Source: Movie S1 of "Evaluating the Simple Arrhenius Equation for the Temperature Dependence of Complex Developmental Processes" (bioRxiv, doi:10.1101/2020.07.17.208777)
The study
The authors film fruit fly (Drosophila melanogaster) and frog (Xenopus laevis) embryos in carefully controlled temperature environments, score when visible developmental events occur, and test how well the Arrhenius equation describes the effect of temperature on developmental timing.

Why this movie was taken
It is the example fly recording from which developmental events are scored by eye. It shows one fly embryo in a single greyscale panel that looks like transmitted light; no fluorescent marker is mentioned. The genotype is not given in the text available. Recordings in the study begin shortly after fertilization. Yellow labels print the elapsed time in minutes and the temperature, which reads 24.3 °C in both the first and last frames. The printed clock runs from 0.0 to 1621.1 min (about 27 h); its zero may not be the zero used in the paper's analysis. The interval between images and the scale are not stated, and many consecutive frames of the file are repeats, so use the printed clock for timing.

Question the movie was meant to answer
What visible changes does the embryo go through at this temperature, and at what times can they be scored?

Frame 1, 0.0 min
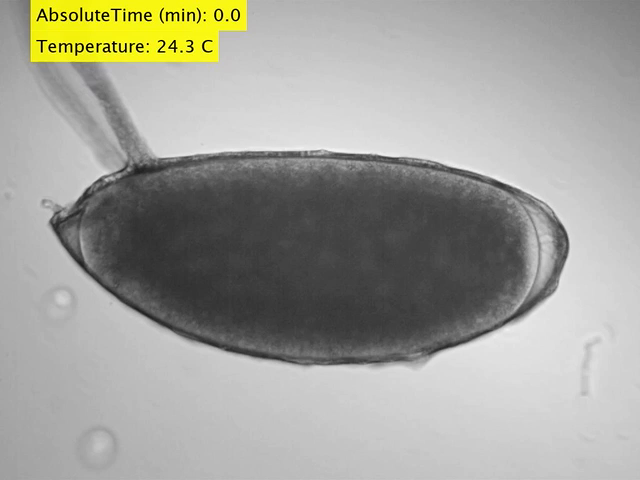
This fly embryo is still a single syncytial cell inside its maternal eggshell. The paired dorsal appendages and the pointed micropyle mark the anterior dorsal end, and the flatter side bearing the appendages is dorsal. The chorion is still on. At both poles the smooth egg surface stands back from its envelopes, leaving perivitelline fluid; the posterior space is about 4% of the egg's length. Light-scattering yolk makes the centre opaque, while yolk-poor cytoplasm forms a paler rim.

In Drosophila, maternal mRNAs and proteins drive 13 rapid, nearly synchronous nuclear divisions without cytokinesis. Nuclei move from the interior to the cortex, pole cells bud at the posterior, and membranes then enclose about 6,000 nuclei during cycle 14. As zygotic transcription takes over, gastrulation, germ-band extension and retraction, dorsal closure, head involution, muscle activity and hatching follow. Each step relies on many enzymes, motors and gene networks, so the experiment asks whether their combined pace follows a simple Arrhenius law. This embryo, held at 24.3 °C, supplies one set of event times.

The rim has a granular, ill-defined inner edge, with no cell outlines, pole cells or furrows visible. Together with the polar spaces, probably made by contraction of the egg cortex, that fits early cleavage with nuclei still deep in the yolk, although the opaque yolk hides them and one frame cannot give the cycle.

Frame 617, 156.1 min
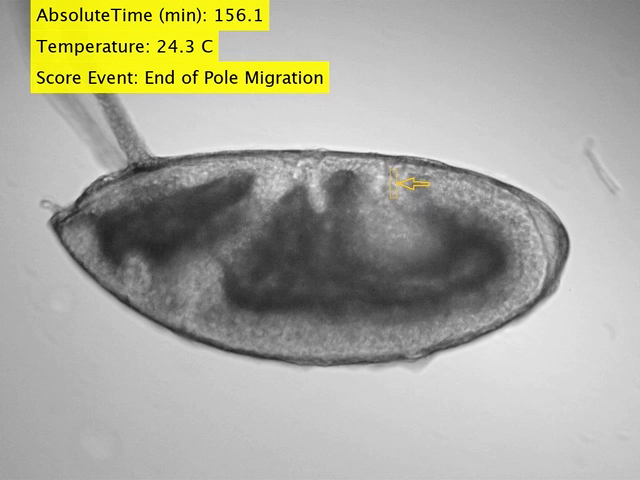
The embryo has gone from syncytium to folded, multilayered gastrula, with pole cells carried from the posterior tip onto the dorsal side. Pole buds first break the smooth posterior surface at 24 min and rounded pole cells fill the polar space by about 36 min, so nuclei had reached that cortex. The 13th cleavage is scored at 61.4 min and the last at 82.4 min, which opens the long cycle 14. Cell elongation is scored from 95.4 to 129.4 min: the yolk-free rim deepens and gains radial striations as membranes, fed by vesicle traffic in other fly embryos, grow between elongating nuclei.

Gastrulation follows at once. Between 130 and 136 min the ventral layer thickens by roughly 40% while the dorsal layer does not, as expected if mesoderm is invaginating along the ventral midline, which faces away from view. Pole-cell migration begins at 135.8 min, passes the scored mid-point at 144.4 and ends at 156.1. In other fly embryos, Fog signalling through Rho and myosin II constricts posterior midgut cells, while cell intercalation extends the germ band. Both probably act here, so pole cells are mainly passengers. The oblique cleft through the anterior yolk fits the cephalic furrow, the mid-dorsal indentations fit transverse dorsal folds, and the pale posterior dorsal pocket is probably the invaginating midgut.

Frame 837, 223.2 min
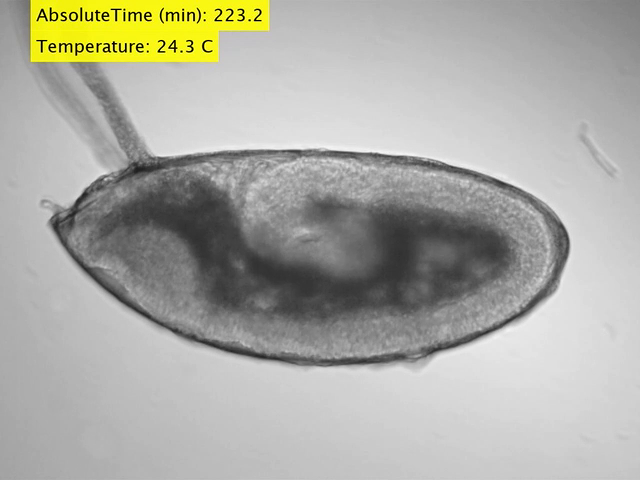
The germ band is completing its extension: its posterior end curls over the dorsal side toward the head and now lies a little over a third of the egg length (about 39%) from the anterior. The advance is fast until about 187 min, when the tip is near 44%, then slows to about a third of that pace. In other fly embryos, pair-rule patterning and Toll receptors concentrate myosin II at junctions between anterior and posterior neighbours; shrinking these junctions makes cells intercalate, lengthening the band, and the invaginating posterior midgut pulls on it as well (PMC4636290). Both probably act here, with slowing as intercalation tapers.

The dorsal folds are squeezed together ahead of the tip and gone by about 187 min, which supports reading them as transient. The cephalic furrow also opens out by about 211 min. Thin, scalloped tissue left between head and band is probably amnioserosa, flattening into a squamous sheet. The midgut pocket has sunk deep into the yolk; a slit visible from about 211 min may be its lumen. A small anteroventral notch may be the stomodeum beginning to invaginate.

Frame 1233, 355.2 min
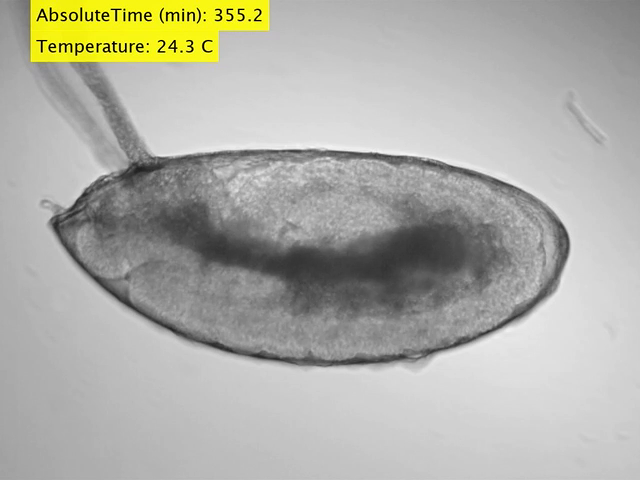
The germ band stops extending and its tip holds behind the head, near 34–35% of egg length, while organs form within it. This fits the stage 10–11 pause, when other fly embryos go through patterned mitoses, neuroblast delamination and segmentation. Small notches along the ventral surface by 310 min may be early segmental furrows, but single cells are not resolved.

The pause is not complete stillness. Tissue in the band still creeps in the extending direction until about 280 min, then reverses: by 355 min dorsal tissue has drifted 2–4% of egg length tailward and ventral tissue about the same headward. The band therefore begins sliding back around the posterior bend while its tip stays put, probably stretching near the tip. A crescent-shaped fluid gap opens at the posterior pole from about 300 min and is clear by 334, as the bend draws away from its envelope.

The anteroventral notch deepens into a cleft by 310–355 min, supporting the stomodeum reading; the lobe ahead of it is probably the clypeolabrum. Behind it, pale tissue pushes back into the yolk, probably foregut with anterior midgut primordium. The posterior midgut pocket loses its sharp outline by about 289–310 min, which fits its epithelium loosening into migratory mesenchyme. The small pit near the band's tip may be the hindgut lumen. The yolk is squeezed into a narrow band between these tissues.

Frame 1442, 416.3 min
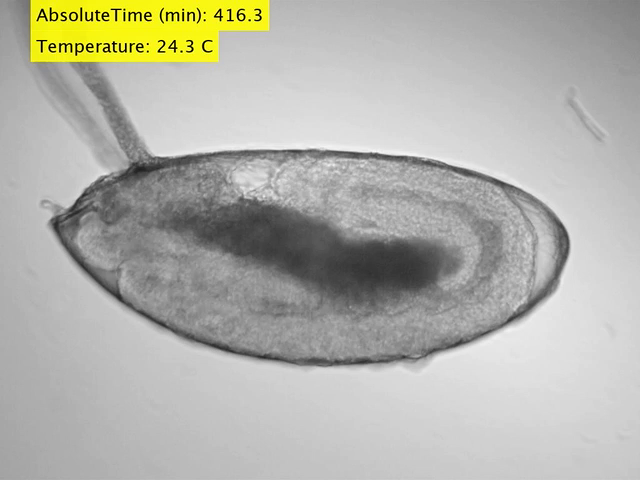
The germ band's tip now lets go and retracts, moving the posterior segments back toward the posterior pole. Onset is scored at 385.9 min, and by 404 min a translucent gap opens dorsally between the head and the withdrawing tip. The slow backward creep of the dorsal band tissue speeds up two- to threefold or more after about 387 min, so the scored onset marks release and acceleration rather than the first backward movement. The small pit moves with the band, which fits hindgut carried by its surrounding tissue.

Thin strands and membrane-like outlines in the gap are probably stretched amnioserosa over clear fluid. In other fly embryos, amnioserosa cells pull on the band's tip through integrin–laminin adhesion, while band cells change shape; genes such as *hindsight* and *u-shaped* are required. Such forces probably act here, though single cells are unresolved.

Yolk shifts forward and upward beneath the gap, while its posterior end shortens and becomes rounded within curved tissue layers, probably including midgut and mesoderm. The posterior fluid space grows alongside the creep, before the scored onset, and reaches nearly 5% of egg length by about 404 min; the band drawing tight around the bend probably opens it, though overall compaction could contribute.

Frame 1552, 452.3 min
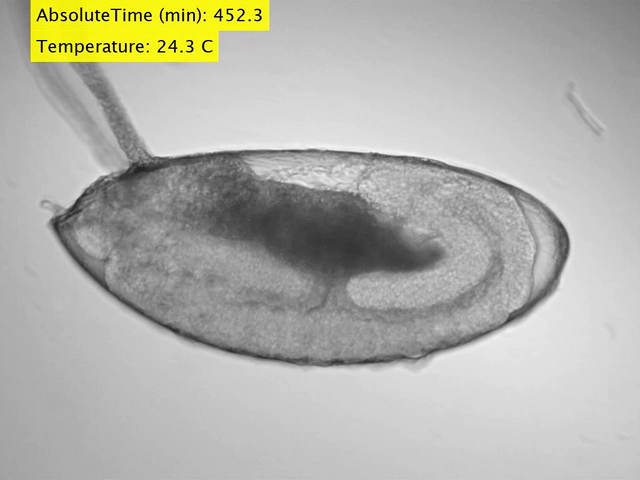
Germ-band retraction is now well under way: the band's dorsal tip has moved from about 43% to 60% of egg length from the anterior. The tip creeps at first, then withdraws faster and fairly steadily from about 428 min. The widening gap is spanned by fine, folded membranes, supporting the reading of amnioserosa exposed as the band leaves. Yolk bulges dorsally beneath it while its posterior end tapers, so the retreating tissues are reshaping the yolk.

Inside, a pale, blunt-ended lobe advances forward beneath the yolk and nears an anterior counterpart that barely moves; by 452 min only a narrow gap with yolk-dark strands separates them. These are probably the posterior and anterior midgut rudiments. In other fly embryos, such rudiments migrate over visceral mesoderm, using integrin–laminin adhesion, then meet and enclose the yolk. Retraction around the posterior bend could also push the posterior lobe forward, and the lobes have not visibly joined here.

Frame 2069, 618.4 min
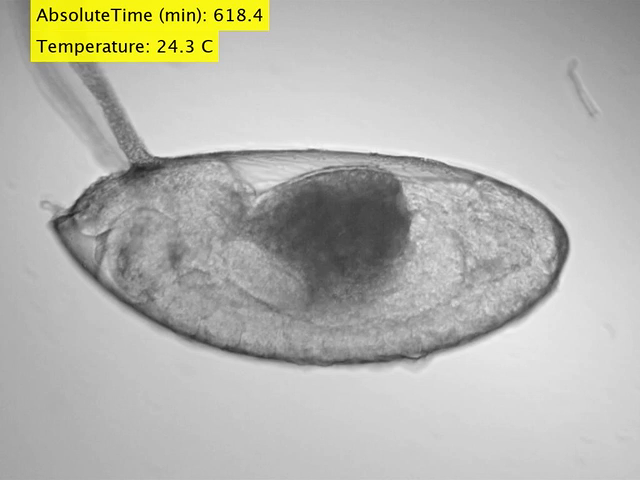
The embryo finishes retracting its germ band, then begins packing its yolk into the forming midgut. The band's tip rounds the posterior end and the end of retraction is scored at 500.7 min, 115 min after its scored onset. The posterior fluid gap narrows through this time and is gone by 531 min, so it was temporary: the returning segments fill the pole.

The midgut lobes are in contact by 482 min, supporting their identification as rudiments that meet. Yolk stays a flat block above them until about 531 min, then withdraws from the head, rounds up and, by 618 min, reaches down between and over the lobes. The midgut is probably spreading around it, although the sides of the tube cannot be followed.

Dorsally, the scalloped cover over the yolk becomes a smooth, domed sheet, probably amnioserosa under tension. In other fly embryos its actomyosin contraction and an epidermal actin cable drive dorsal closure; advancing epidermal edges are not resolved here. A cleft behind the head deepens from 531 min, and the small fluid space beneath the clypeolabrum widens along the anterior ventral side by 561 min, both probably marking early head involution.

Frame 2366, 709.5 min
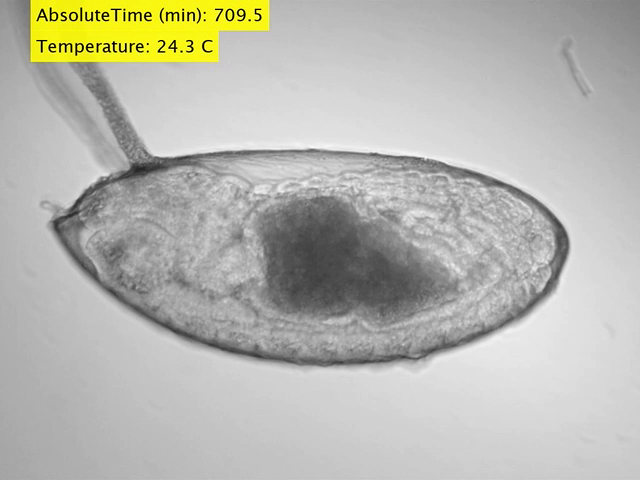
The embryo is closing its back and enclosing its yolk in a gut chamber. The smooth domed sheet flattens as the yolk sinks away from the back, a step scored as yolk retraction at 673.1 min. By 666 min pale, scalloped tissue lies over the yolk, its bumps sharpening by 691 min. This is probably segmented epidermis replacing amnioserosa, so dorsal closure is complete or nearly so, although the midline seam is out of view. In other fly embryos, amnioserosa contraction pulls the flanks together and epidermal zippering seals them; here the sinking yolk probably reflects both this closure and midgut sheets drawing it inward.

Yolk spreads ventrally over the outlined anterior lobe by 651 min, then tapers posteriorly, as expected if midgut sheets are wrapping it into a sac. By 709 min a ventral notch and a dorsal step indent the yolk, possibly the first midgut constriction. In other embryos, visceral mesoderm makes these constrictions under Hox, Dpp and Wingless control.

The cleft behind the head becomes shallower. Anteroventrally, the lobe behind the mouth cleft shifts a little forward, leaving fluid mainly at the anterior tip, and a curved line appears inside the head, probably infolding pharynx or frontal sac. All fit head involution.

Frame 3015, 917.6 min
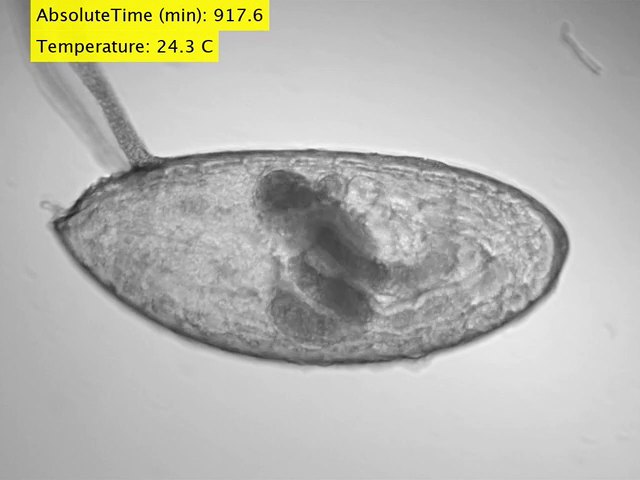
The midgut divides its yolk-filled sac into chambers, then remodels them into a coiled tube. By 745 min one cleft separates the posterior yolk while a second notch cuts in ventrally ahead of it. Yolk segregation is scored at 765.8 min, when both clefts are deep and pale-walled, leaving three main yolk chambers. This supports reading the earlier notch as a constriction, with the first complete cleft probably the central one. In other fly embryos, Ubx-driven Dpp and Wingless signalling pattern it, and visceral muscle tightens around the gut.

From about 809 min the chambers bend and lengthen, and by 881–917 min narrower, overlapping loops run obliquely across the body. Visceral muscle and gut-cell rearrangement probably drive this. Yolk looks paler posteriorly, perhaps because the tube is thinner there or yolk is being consumed.

The anterodorsal fluid space persists through 845 min, shrinks by 881 and is gone by 917, as the body comes to fill the shell. The cleft behind the head is no longer distinct, consistent with advancing head involution.

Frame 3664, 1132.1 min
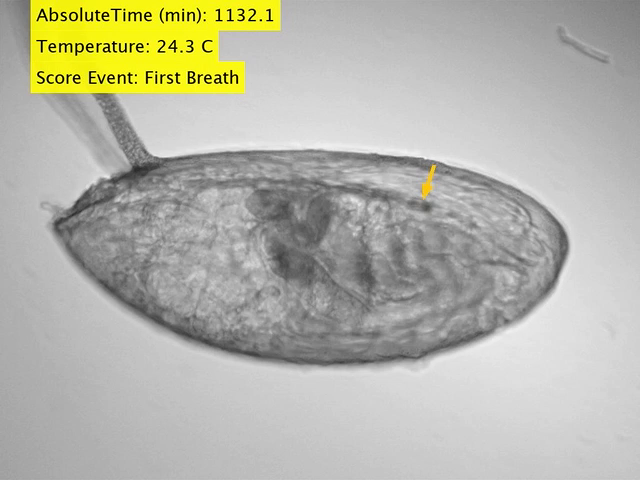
The embryo has become a nearly finished, moving larva and begins filling its tracheae with gas, scored as "First Breath" at 1132.1 min. A dark, thin line running lengthwise beneath the back, ending in a darker spot near the posterior third, was absent at 1129 min and is probably a dorsal trunk, visible because gas refracts light unlike the surrounding fluid. In other fly embryos, tracheal cells clear luminal proteins by endocytosis, then lose the liquid, and gas appears within minutes, perhaps by cavitation; differentiated body-wall muscle is needed, but contraction appears not to be (PMC4736026).

Movement starts well before this. From about 945 min the posterior two-thirds of the body changes position between images while the shell stays still, and by about 1040 min the change per image has roughly doubled from its earlier steady level, with the head joining in. This fits the onset of muscle twitching, which in other fly embryos begins as brief, isolated contractions before circuits become coordinated (PMC10713690). Gut peristalsis probably contributes, since the midgut loops also change shape. An arc inside the anterior shell at 1062 min may be the head pulling back, and the body is blurred by motion at 1132 min. The loops become paler from about 1062 min, consistent with thinning or yolk consumption.

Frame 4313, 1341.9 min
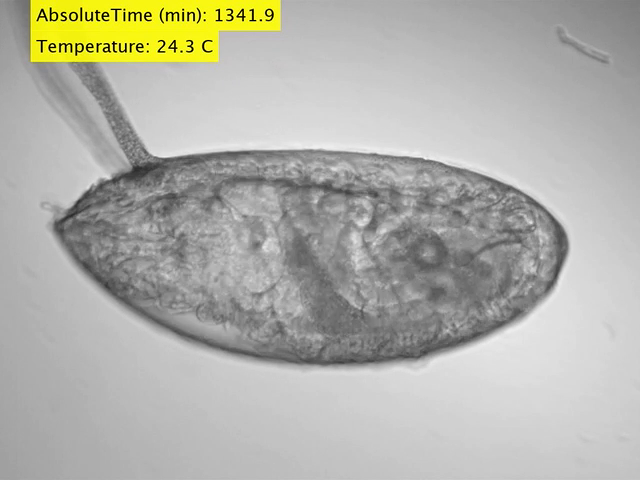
The larva stays in its shell, with gas-filled tracheae and active muscles, as it uses up its yolk. By 1135 min, one image after First Breath, the dorsal trunk is already a sharp, double-walled dark line along much of the body, so filling takes only minutes. It persists, which supports the gas-filling reading. At 1306 min the trunk bends sharply and short side branches appear, then it is nearly straight again. Body-wall contraction probably flexes it, although focus and rolling also change how much of the tube is visible.

The dark midgut loops pale, especially between 1162 and 1270 min, while keeping their oblique arrangement. Yolk digestion, thinning and movement of gut contents could all contribute. The ring-like profile in the posterior third, clear from 1234 min, is probably a gut loop seen end-on.

Posture changes at nearly every image at first, then comes in bouts. The body wall draws away from the shell anteroventrally at 1306, 1330 and 1342 min, but lies against it from 1309 to 1327 and again at 1336–1339 min, so each gap is a passing contraction rather than shrinkage. In other fly embryos, motor circuits mature from isolated twitches into crawling-like waves before hatching (PMC10713690); images 3 min apart cannot show that coordination here.

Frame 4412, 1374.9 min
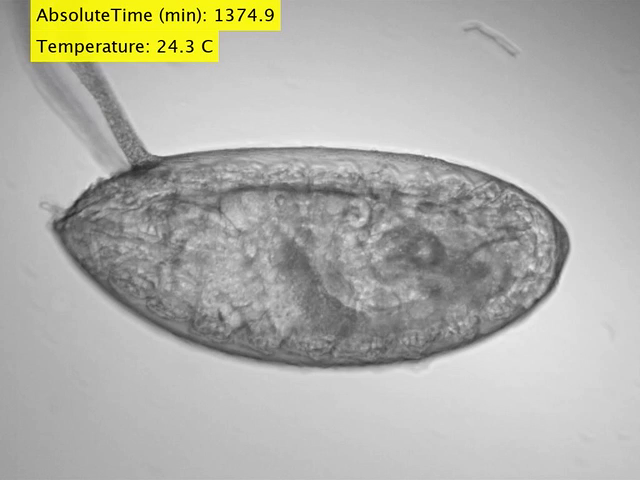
The larva alternates still posture with brief muscle activity, with no visible step in organ formation. The anteroventral fluid gap closes by 1345 min and reopens slightly at 1351 min; posture then looks almost the same through 1366 min. At 1369 min the head and anterior trunk are smeared by motion while the posterior gut stays sharp, so this movement is mainly anterior. The body wall pulls away from the shell anteroventrally and along the back, and the dorsal trunk buckles slightly; by 1372–1375 min all have returned close to their earlier positions, which confirms the gap as a recurring contraction posture.

In other late fly embryos, an active phase of peristalsis is followed by a short rest before the vigorous head movements of hatching (PMC10713690). This quieter spell may correspond to that rest, though movements between views may be missed.

The oblique midgut loops barely change, so yolk use is too slow to see over 33 min.

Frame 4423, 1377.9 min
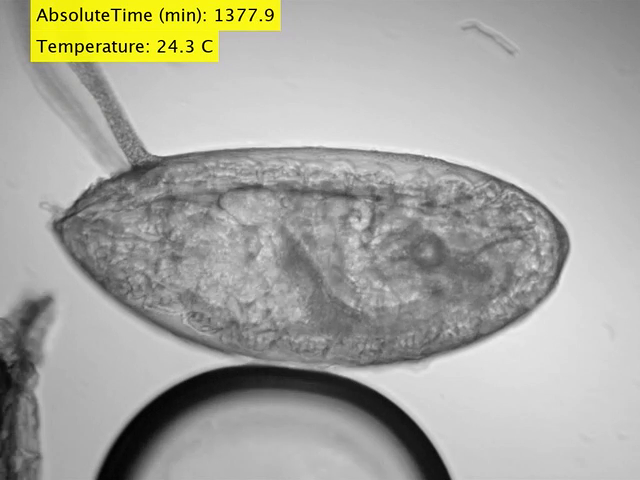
The larva is probably in another muscle contraction, still inside an intact shell. Within 3 min its body wall draws away from the shell anteroventrally, reopening the fluid gap seen at 1306 and 1342 min, and a scalloped space also shows along the posterior back. This supports reading the gap as a recurring posture. The oblique midgut loop narrows and gains a sharper edge, probably because body-wall or visceral muscle shifts and presses on it, although rolling or focus could contribute. The tracheal trunk stays nearly straight and gas-filled, though less dark in its middle part.

A large, dark-rimmed bubble or droplet now lies against the ventral shell, and a dark object has arrived near the head end. Both are outside this egg, whose outline and position hold, so neither marks hatching or a leak from its tracheae. The object could be part of a neighbouring hatched larva, but too little is visible to identify it.

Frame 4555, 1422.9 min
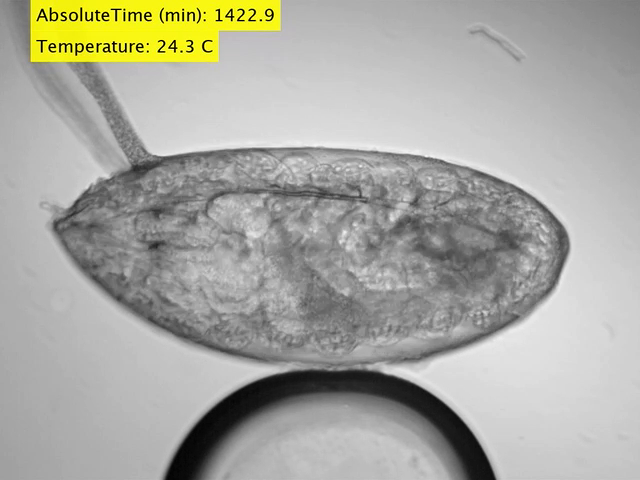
The larva stays mostly still for about 45 min, with two clear bouts of movement, and remains inside its shell. At 1396 min the body shifts: the head end darkens with several marks, the tracheal trunk shows two sharp walls and the gut loop is displaced. It is back near its former posture by 1399 min and changes little through 1420 min. By 1423 min a second bout has pulled the body wall away from the mid- to posterior ventral shell; the back bulges in larger segmental folds, and the oblique gut loop is broader and less distinct. Body-wall muscles have probably contracted and rolled the body slightly. The trunk's two sharp walls and short side branch support gas-filled airways, but rolling into focus could explain their clarity.

Dark marks near the head at 1396 min recur by 1417 and 1423 min. These may be hardened mouthparts being drawn back; in other fly larvae, mouth hooks help open the eggshell, but no tearing is visible here.

The neighbouring dark object is gone by 1381 min, within 3 min of being seen, which suits a moving larva, though drift is possible.

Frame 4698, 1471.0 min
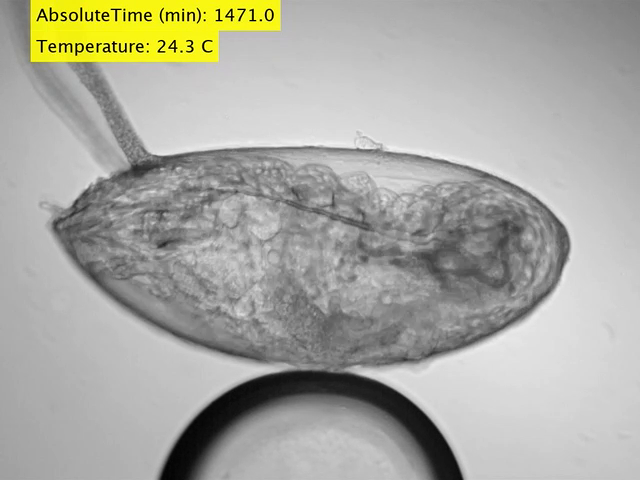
The larva is moving more strongly, with repeated head retractions and body bends that deform it but do not yet open the shell. The mid-ventral gap closes by 1426 min, so the change at 1423 min was a temporary posture. At 1447 min the head is drawn back from the anterior tip, leaving fluid there, and it has refilled the tip by 1450 min.

A dorsal space appears thinly by 1438 min. At 1453 min the posterior back is deeply hollowed and crumpled into segmental folds, with the gas-filled trunk tilted ventrally toward its rear; the hollow eases by 1456–1468 min and returns at 1471 min. It is therefore a repeated bend, probably made by body-wall muscles shortening the larva against trapped fluid, with rolling adding to the effect.

Dark marks in the head recur and shift, supporting the mouthpart reading. In other fly embryos, vigorous head movements and complete body waves rupture the envelope (PMC10713690); the shell outline is intact here. A looped tube in the posterior body grows distinctly darker by about 1456 min; it may be gut contents or Malpighian tubules, and focus may contribute.

A rounded, dark-edged body passes beyond the posterior pole at 1426 min and is gone by 1429, when debris around the egg has also moved. This strengthens the view that a hatched neighbour is crawling past.

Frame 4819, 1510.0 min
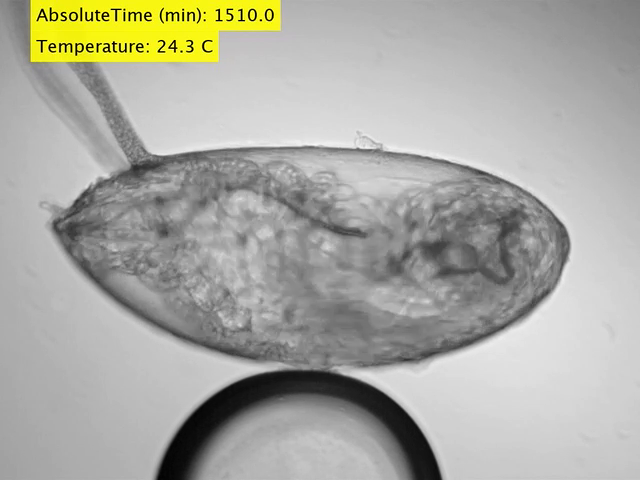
The larva keeps cycling through body bends and now also thrusts forward, still without opening its shell. By 1477 min the posterior back has risen toward the shell while fluid collects ventrally and the anterior tissue is smeared by motion; by 1483 min the body nearly fills the shell and the tracheal trunk is almost straight. A large ventral gap at 1486 min and a dorsal hollow at 1489 min follow, then a milder dorsal dip with an anteroventral gap at 1498 min.

At 1501 and again at 1507 min the rear of the body pulls forward from the posterior pole, leaving fluid there, while the head presses into the anterior tip or is smeared by motion. This fits a forward, crawling-like push. At 1510 min the deep dorsal hollow returns, with the trunk tilted ventrally. Segmental body-wall muscles probably push fluid from side to side and end to end, rather than making a step toward collapse or exit.

Fine rows of tooth-like points along the ventral surface, clear at 1483 and 1504 min, are probably denticle belts, whose cuticle gives larvae traction for crawling.

A dark, angular tube persists posteriorly while surrounding tissue shifts. It may be gut holding residual contents, or Malpighian tubules, which can darken with urate.

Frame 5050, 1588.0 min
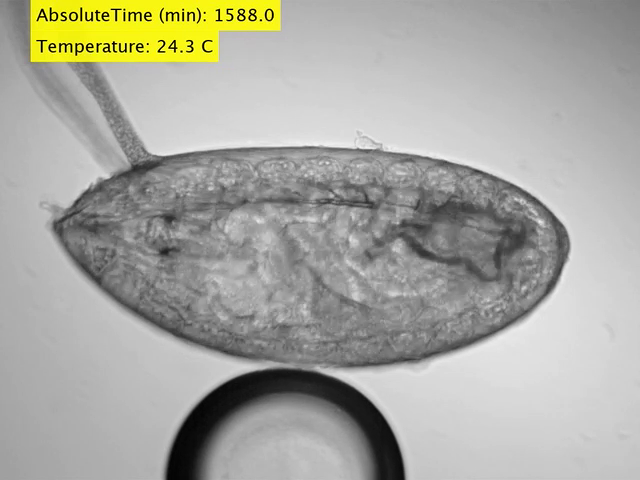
The larva alternates forward thrusts with deep head retractions, still without opening its shell. At 1513–1516 min its rear is drawn forward from the posterior pole, and the dorsal hollow is gone by 1522–1525 min, confirming both as passing postures. The head end draws back from the anterior tip at 1534–1537 min, again at 1549 min with motion smear, and farthest at 1573–1576 min, leaving roughly the anterior sixth of the shell filled only with fluid. Tissue behind it is then pleated crosswise, as expected if longitudinal body-wall muscles shorten the anterior segments. The larva refills the tip by 1540, 1552 and 1579 min, so each retraction lasts only minutes; at 1552 min fluid instead lies at the posterior pole, as if the body has pushed forward and displaced it. In other fly larvae, vigorous head movements and complete peristaltic waves rupture the envelope (PMC10713690); no tear is visible here.

Fine dark branches beneath the trunk at 1549–1561 min are probably gas-filled tracheae, brought into view by rolling. The dark posterior tube keeps its narrow, looped form while the gut stays pale, favouring urate-filled Malpighian tubules over gut contents.

